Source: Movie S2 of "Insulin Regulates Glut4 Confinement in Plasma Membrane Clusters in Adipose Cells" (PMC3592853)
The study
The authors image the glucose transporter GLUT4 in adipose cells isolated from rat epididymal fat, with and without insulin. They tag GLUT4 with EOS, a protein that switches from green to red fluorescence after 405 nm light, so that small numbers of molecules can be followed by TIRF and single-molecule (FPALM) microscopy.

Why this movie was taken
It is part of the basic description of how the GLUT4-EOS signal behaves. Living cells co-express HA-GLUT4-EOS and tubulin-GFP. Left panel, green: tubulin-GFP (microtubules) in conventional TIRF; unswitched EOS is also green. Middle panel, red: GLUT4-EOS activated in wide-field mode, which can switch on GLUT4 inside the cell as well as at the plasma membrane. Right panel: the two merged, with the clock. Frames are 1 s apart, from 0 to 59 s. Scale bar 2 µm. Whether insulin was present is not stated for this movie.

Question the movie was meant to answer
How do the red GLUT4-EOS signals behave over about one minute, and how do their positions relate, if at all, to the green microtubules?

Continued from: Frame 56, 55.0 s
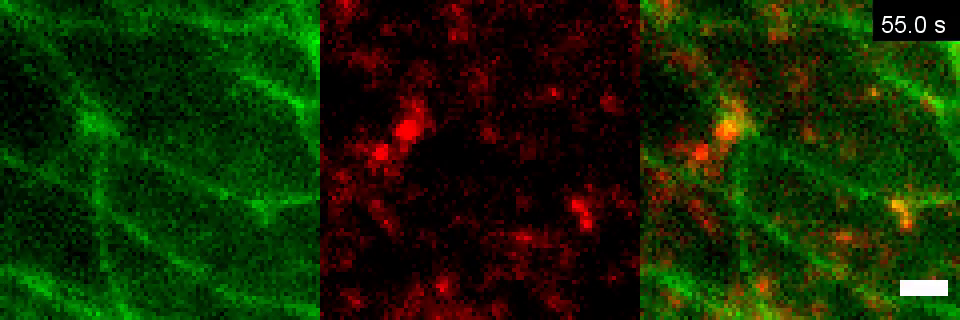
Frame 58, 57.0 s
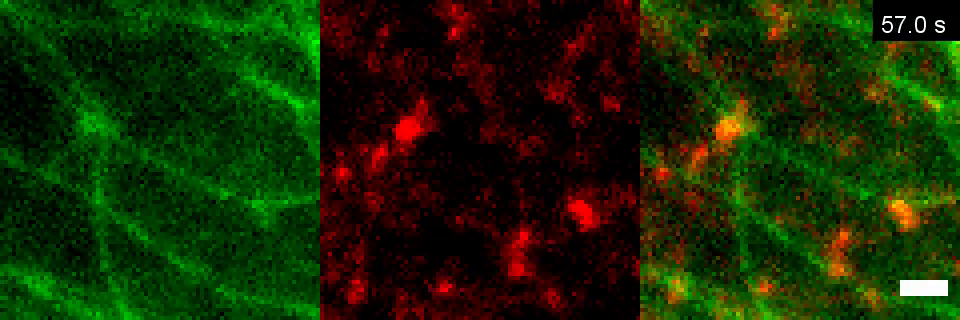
The adipose cell brings GLUT4 back to the long lower microtubule, this time as part of an elongated body joined to the middle lower punctum. That punctum is a weak horizontal patch at 55 s. By 56 s faint signal reaches from it to the fibre, and at 57 s the whole is a bright body about 1.5 µm long, with its upper end at the old site and its lower end on the microtubule. Because it brightens along its length and lies across the fibre, a tubular endosome settling into the TIRF layer fits better than a carrier arriving along the track; several vesicles could look the same. The same two sites were briefly linked at 25 s, and the lower one is about where the second candidate carrier seemed to arrive, so that patch may have been this structure's tip rather than cargo.

The store's loop narrows to a short point, and its neighbour dims, then becomes a thin streak. The streak left of the thin branch blurs and fades without travelling. The body at the crossing broadens in place, and the microtubules keep their layout.

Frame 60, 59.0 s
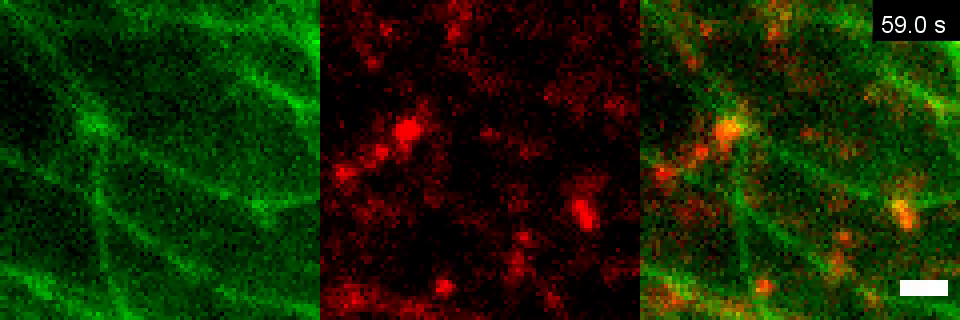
The adipose cell ends the minute with its main GLUT4 sites anchored and their connections still changing. The elongated body from the middle lower punctum to the long lower microtubule dims at 58 s, leaving weaker spots at its two ends by 59 s, so it was another brief appearance. The store, its neighbour and a brightened outer spot now line up over about 3 µm, along the same path as at 44 s but with weaker links. That recurrence favours a persistent tubular endosome or a fixed row of vesicles over chance.

Over the microtubule bundle near the lower left, a spot brightens at 58 s, then gives way to a broad patch and a band about 4 µm long, roughly following the bundle. Fusion could contribute, but membrane diffusion alone would probably not spread GLUT4 that far in a second; vesicles or a tubule along the bundle fit better.

The microtubules show little net displacement over the minute, though their smoothed view hides brief movements. Most resolvable GLUT4 stayed local, on or off visible tracks. The run past the store at 26–33 s is well supported, while the one at 46–48 s remains doubtful.

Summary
The adipose cell stores GLUT4 in endosomes and small vesicles. Other work shows that insulin increases its delivery to the plasma membrane and that microtubules can carry it over long distances. Here, a large GLUT4 store stayed at a microtubule junction from 0 to 59 s, while its smaller neighbour, about 1.6 µm away, repeatedly joined and separated from it. Weak signal extended this pair into a chain, clearest at 44 s and fainter at 13, 29 and 59 s, probably a flexible tubular endosome or clustered vesicles. Lower puncta stayed in place but flickered, as tethered structures moving within the TIRF layer would. One bright carrier appeared to run past the store along a microtubule at about 3 µm/s from 26 to 29 s, pause until 31 s, and reach a microtubule crossing by 33 s, where a bright GLUT4 body stayed to the end. A second, dimmer run at 46–48 s is doubtful. Microtubules moved little over the minute, but their view is smoothed over about ten seconds, so brief track movements could be missed. Nothing in this movie marks fusion: no clear dispersal was seen, but fusion that keeps GLUT4 clustered would look like tethering. Insulin status is unknown.

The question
The movie answers partly. It shows clearly that the brightest GLUT4-EOS structures mostly stay within a small area for a minute while their shape, brightness and links fluctuate. Their relation to microtubules is mixed. The store and the body at the crossing lie beside tubulin-GFP fibres, but about a quarter to two-fifths of the lasting GLUT4 sites lie within 0.4 µm of a visible fibre, close to the share expected by chance. By contrast, the most conspicuous moving signal (28–31 s) lay directly on a fibre. So microtubules probably serve as tracks for a few carriers rather than as the place where most GLUT4 is held. One-second sampling, unswitched EOS in the tubulin channel and tracks above the TIRF layer prevent a firm conclusion about attachment.

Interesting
1. The store's chain reappears along a similar path, mostly without a visible microtubule. A persistent tubular endosome could supply GLUT4 locally; GLUT4 tubules over 2 µm long occur in muscle fibres (PMC10171867). Confidence is moderate for recurrence, low for continuity. Faster super-resolution imaging with an endosomal marker, plus local photobleaching, would test whether GLUT4 exchanges along it.

2. The two largest lasting bodies sit at a microtubule junction and a crossing, and the one clear carrier passed the first and stopped at the second. Such sites might halt or capture carriers; muscle GLUT4 is also enriched where microtubules intersect (PMC10171867). After the arrival, signal at the crossing also rose in the tubulin channel, probably from unswitched EOS. Confidence is moderate for the run, low for capture, since there is one event. A spectrally separate tubulin label, faster imaging and nocodazole would test it.

3. Anchored puncta fade and recover in place, notably at 10–11 s. They may be vesicles bobbing on tethers, or clusters retained in the membrane after fusion, the usual outcome in unstimulated adipocytes (PMC10600063). Confidence is moderate for flicker, low for cause, since focus shifts could contribute. Simultaneous TIRF and epifluorescence, a focus reference and a pH-sensitive fusion marker, with and without insulin, would separate these.

